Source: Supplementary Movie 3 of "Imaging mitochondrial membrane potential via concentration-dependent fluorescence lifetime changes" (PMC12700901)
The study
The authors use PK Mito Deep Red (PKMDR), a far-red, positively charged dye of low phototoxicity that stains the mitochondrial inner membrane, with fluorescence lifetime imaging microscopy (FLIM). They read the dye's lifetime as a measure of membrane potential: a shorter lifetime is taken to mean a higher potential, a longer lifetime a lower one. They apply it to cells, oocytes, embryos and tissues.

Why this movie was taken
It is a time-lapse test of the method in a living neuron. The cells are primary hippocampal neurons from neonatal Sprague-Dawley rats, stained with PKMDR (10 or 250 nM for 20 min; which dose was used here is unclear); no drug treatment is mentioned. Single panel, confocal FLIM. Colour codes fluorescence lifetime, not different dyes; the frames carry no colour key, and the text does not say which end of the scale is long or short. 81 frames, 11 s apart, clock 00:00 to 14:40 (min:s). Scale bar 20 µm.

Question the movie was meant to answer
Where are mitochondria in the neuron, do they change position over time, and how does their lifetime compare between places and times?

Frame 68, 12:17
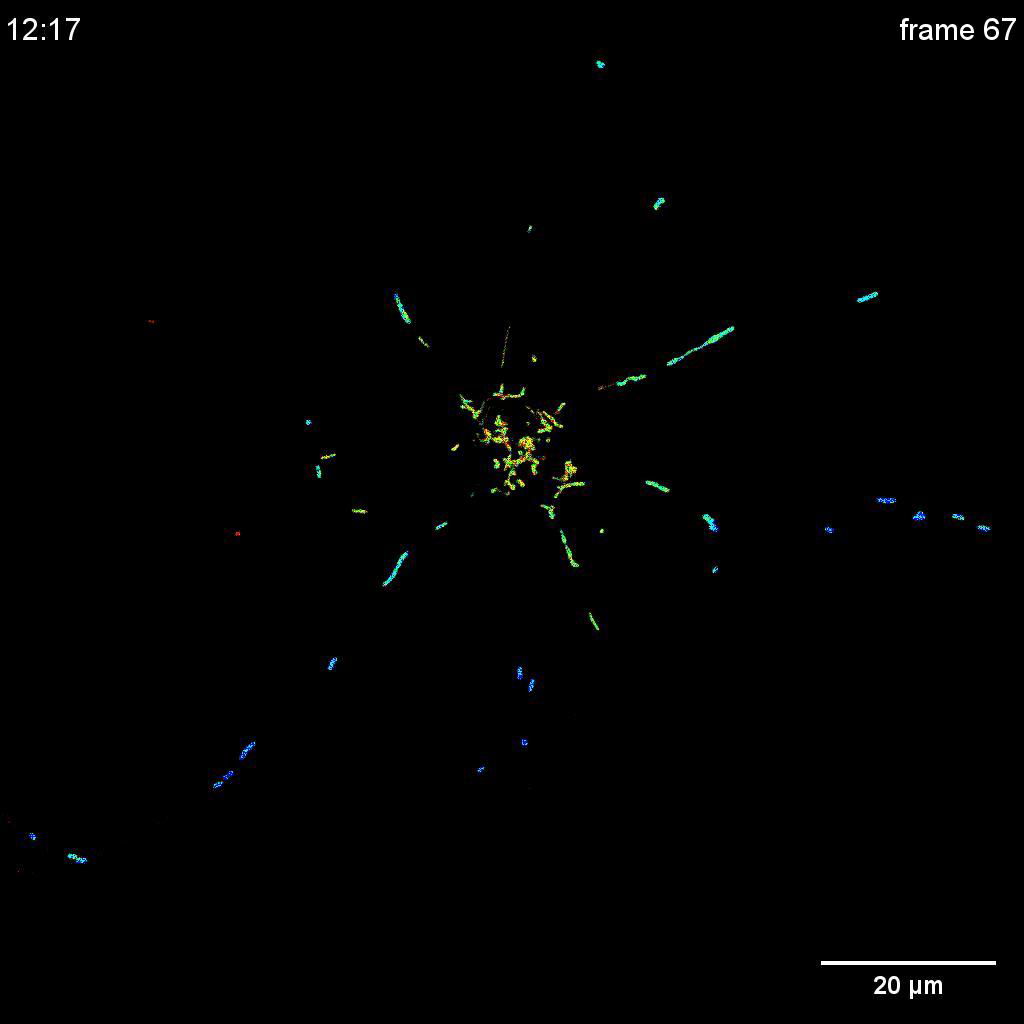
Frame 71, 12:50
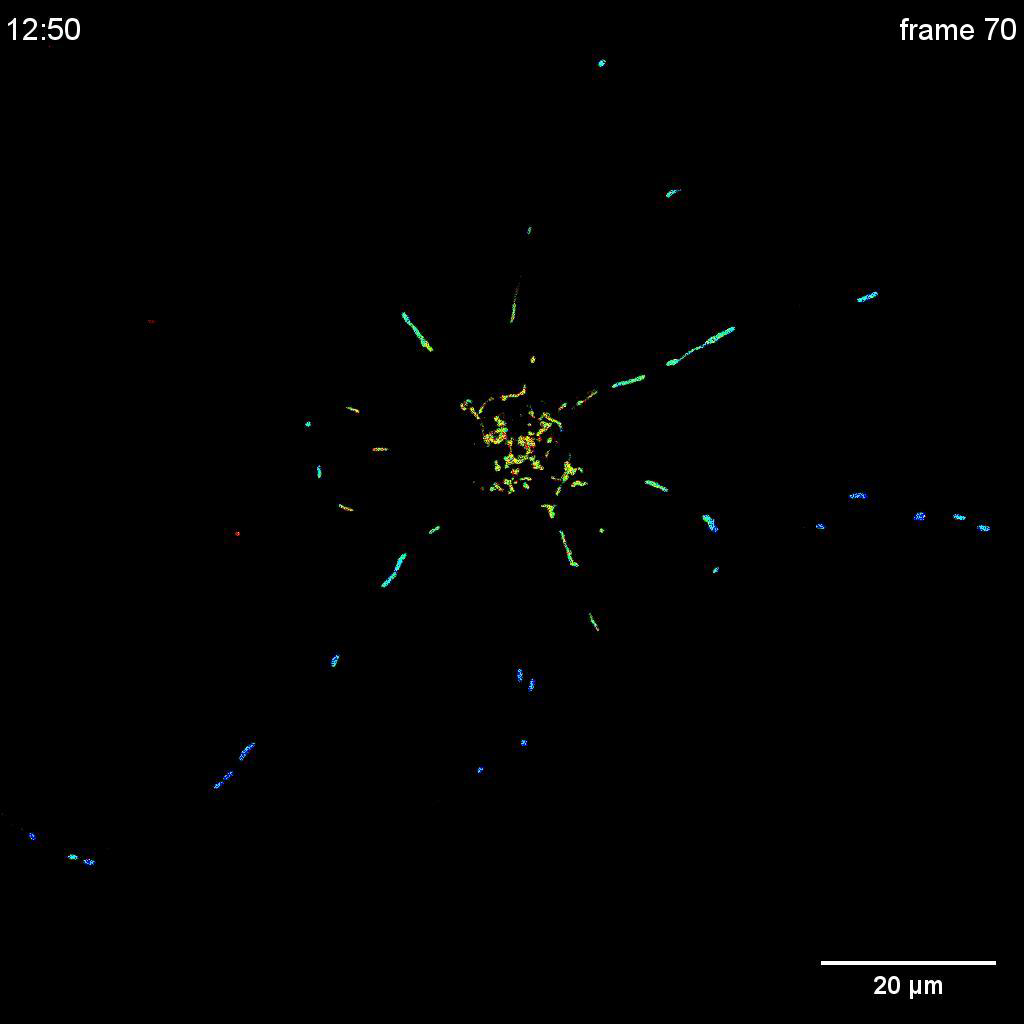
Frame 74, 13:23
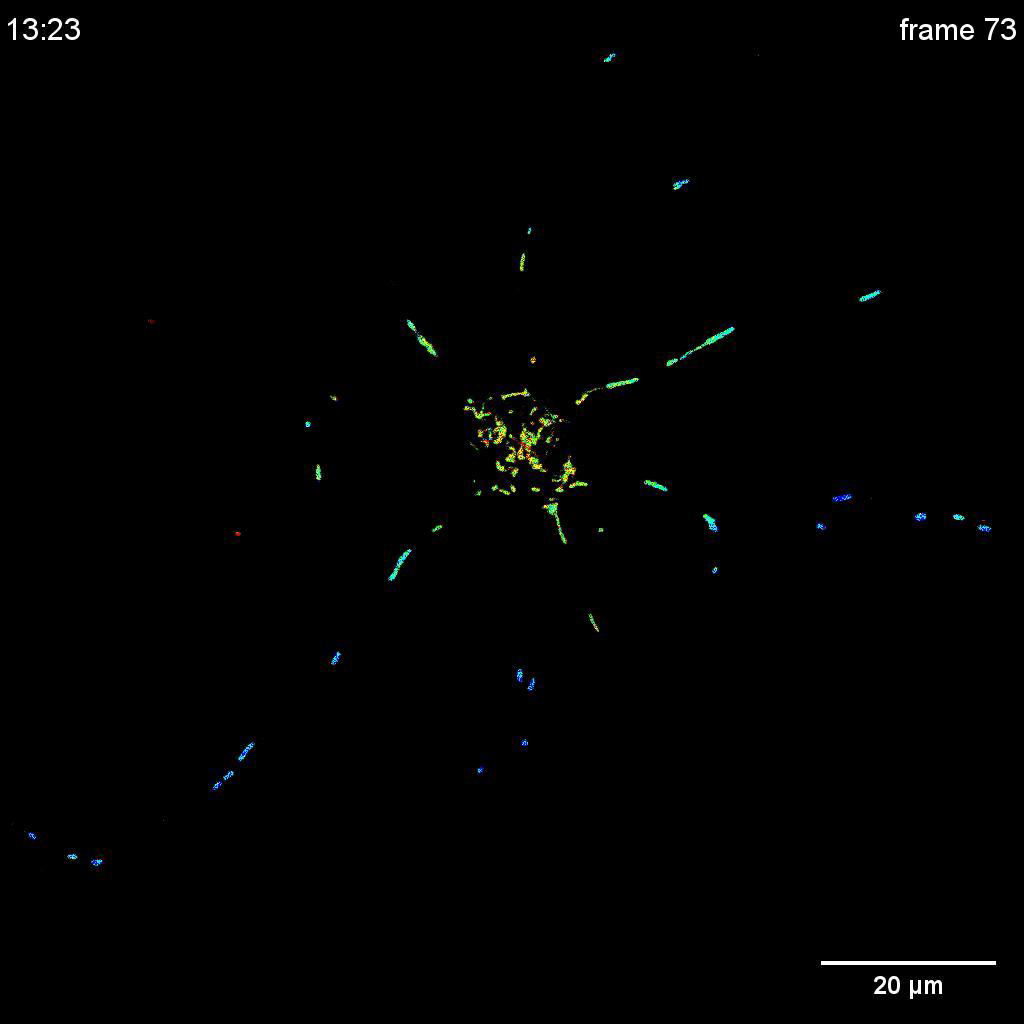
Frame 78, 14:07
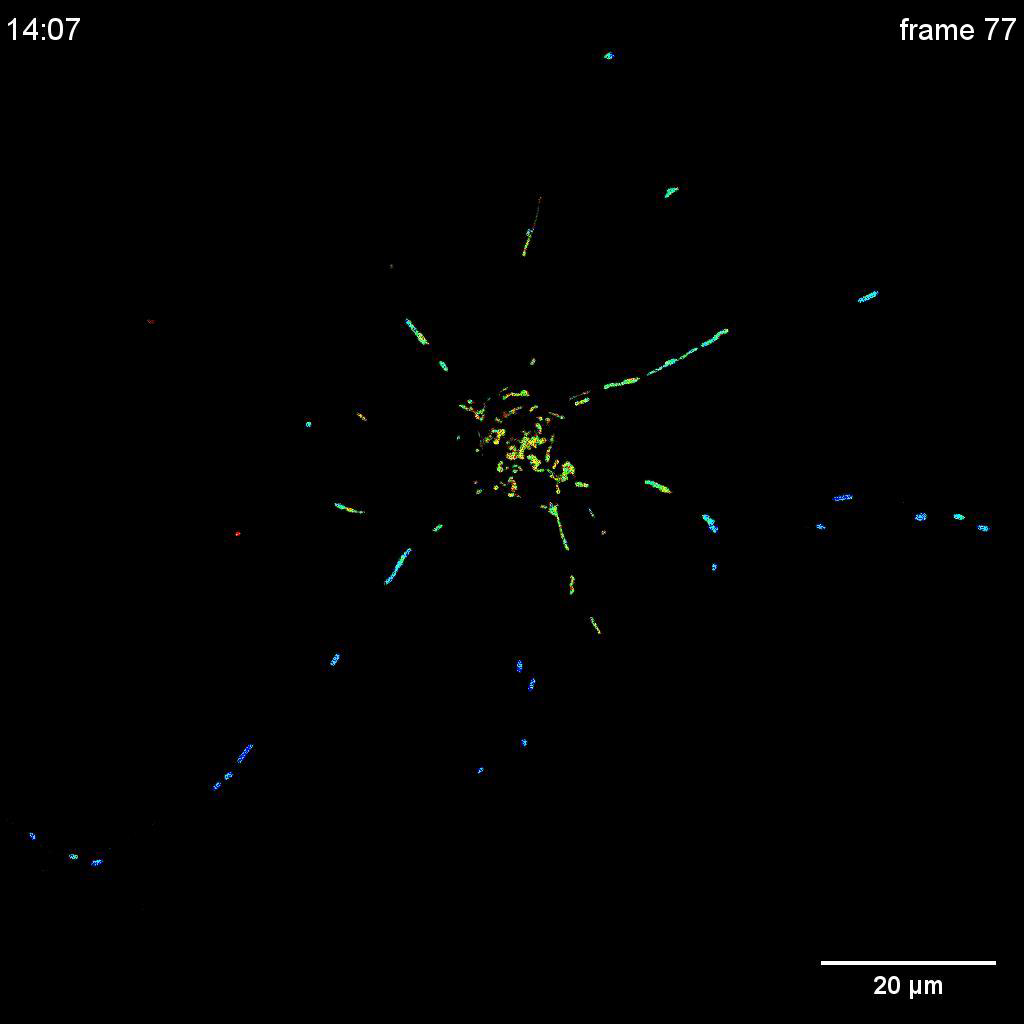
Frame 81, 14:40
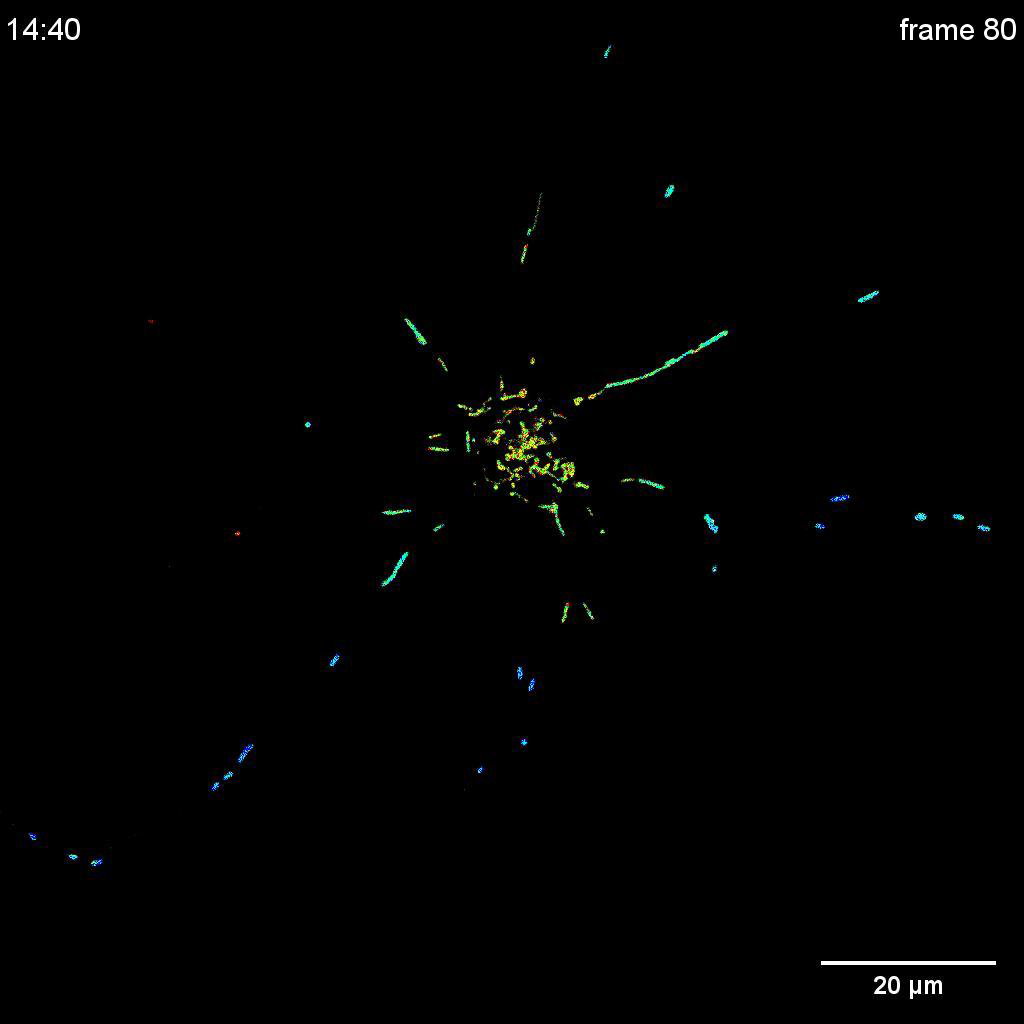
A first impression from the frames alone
A long-lasting thin extension joins a docked mitochondrion to its small neighbour, loses contact and re-forms. From about 11:55 the docked mitochondrion has a thin process toward its small inner neighbour. It parts at 12:28, is back by 12:50 and is present in later frames, with the whole row continuous by 14:40. That is much longer than the seconds-long passages of travellers, and the strand looks intermediate- to distal-type rather than soma-like, which fits a passing export poorly. From other work, motors can draw thin tubules or nanotunnels from anchored mitochondria. Inference: this may be such a tubule linking two immobile organelles. A thin separate mitochondrion stalled in the gap remains possible.

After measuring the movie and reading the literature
Thin strand is probably a separate, shuttling mitochondrion
In one branch of one rat neuron, a thin strand between two mitochondria stands clear of the larger one in at least 6 of 16 frames and free of both in 3, so it is more likely a small moving mitochondrion than a lasting bridge, although a fragment pulled off the larger one is not excluded.

The first reader saw a docked mitochondrion in a rat hippocampal neurite send a thin extension to its small inner neighbour, lose contact and re-form it, and inferred a motor-drawn tubule between two immobile organelles.

What cannot be tested comes first. There is no membrane or matrix marker, frames are 11 s apart, and this is one event in one neurite, so fusion, membrane continuity and the strand's identity from frame to frame are open.

The thin strand is real. Its attachment is not stable. Over frames 66-81, at four brightness thresholds, it is clearly separate from the docked body in 6 of 16 frames and free of both organelles in 3 of 16 (frames 66, 69, 78). Four more have only a marginal gap, one is too faint to score and one has no strand at all. Against my reading, 4 of 16 are joined to the docked body, and at the lowest threshold, which lies within compression noise, frames 72 and 76 run unbroken to the neighbour.

Two frames argue for an independent organelle. At frame 67 the gap is empty and the docked body is 9 pixels wide, the only one of 81 frames at 8 or more, as though something lay on top of it. At frame 78 the strand lies beside the neighbour and clear of the docked body. A similar visit fills the gap in frames 15-25 and ends with a widened docked body; part of it is visible, unarrowed, in Fig. 6c.

Colour gives weaker support. In the 3 well-exposed frames the strand is yellower than 95% of dim docked-body samples, hence soma-like, with longer lifetime on the published scale. Weaker frames are mixed, and two look docked-like.

The docked body is not immobile: its edges move 2.6-3.4 µm toward the soma between frames 49 and 77. In the last frame it joins its outer row, but the inner neighbour remains separate.

My best reading, about 70%, is a small soma-type mitochondrion, or several in turn, shuttling past and overlapping its neighbours. Encounters of moving with stationary mitochondria are known. A piece split from the docked body remains possible, since a yellow segment was joined to it at frames 64-65 and such breakage is known in other cells. A rooted nanotunnel is less likely, though these occur in rat neurites. The paper reports transport in this gap, but I found no mention of this strand. The other two movies contain no neurites. Interest is low.

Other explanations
(1) Thin piece drawn or split from the docked body, then free, perhaps rejoining: about 13%. For: joined yellow segment at f64-65, free at f66; tail at f68, free at f69; such breakage is known in cell lines. Against: the f64-65 segment already differs in colour from the docked body, and overlap explains it too.
(2) Tubule that stays rooted on the docked body and repeatedly touches the neighbour: about 10%. For: joined in 4 of 16 frames, through-continuous in 2 of 16 at V>30; nanotunnels exist in rat hippocampal neurites. Against: 6 of 16 clear gaps, f67, f78.
(3) One persistent connection made patchy by focus, photon threshold or compression: about 7%. For: strand is dim, f70 barely visible, continuity depends on threshold. Against: well-formed free strand at f66 and f78 with an empty gap at all four thresholds.

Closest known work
Nearest: PMC4705540 (opened in passages). In Drosophila axons moving and stationary mitochondria regularly fuse and separate (27 of 35 events). Same: a mover meets a stationary organelle and parts. Differs: fly axon, fusion tested by photobleaching. Left as new here: only one further, untested example with lifetime colour, in a rat neurite. PMC13139008 (opened): nanotunnels under 220 nm in adult rat hippocampal and cortical neurites by electron microscopy; static. PMC7478960 (opened): KIF5B-driven thin tubules that extend, retract and fuse, in cultured cells. PMC10998583 (opened): thin tails that extend, retract or break off, cell lines. PMC4700525 (abstract only): mitochondria-on-a-string in Alzheimer's brain.

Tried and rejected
A single threshold (my first pass) hid that continuity depends on it; replaced by four thresholds. "Gaps in most frames" was narrowed to 6 of 16, and "no frame continuous" was withdrawn at V>30. A nearly constant strand length was dropped as evidence: about 2.3-2.9 µm at f66 and f78, but about 1 µm at f79. A long stay "f39-66" was narrowed: gap pixels exceed 50 in f15-25, f42-52 and f55-66, with near-empty frames at f53-54, and this counts the neighbour and, late on, the docked end too. Phase correlation gave degenerate drift; four reference boxes were empty. Kymograph hides side-by-side organelles.

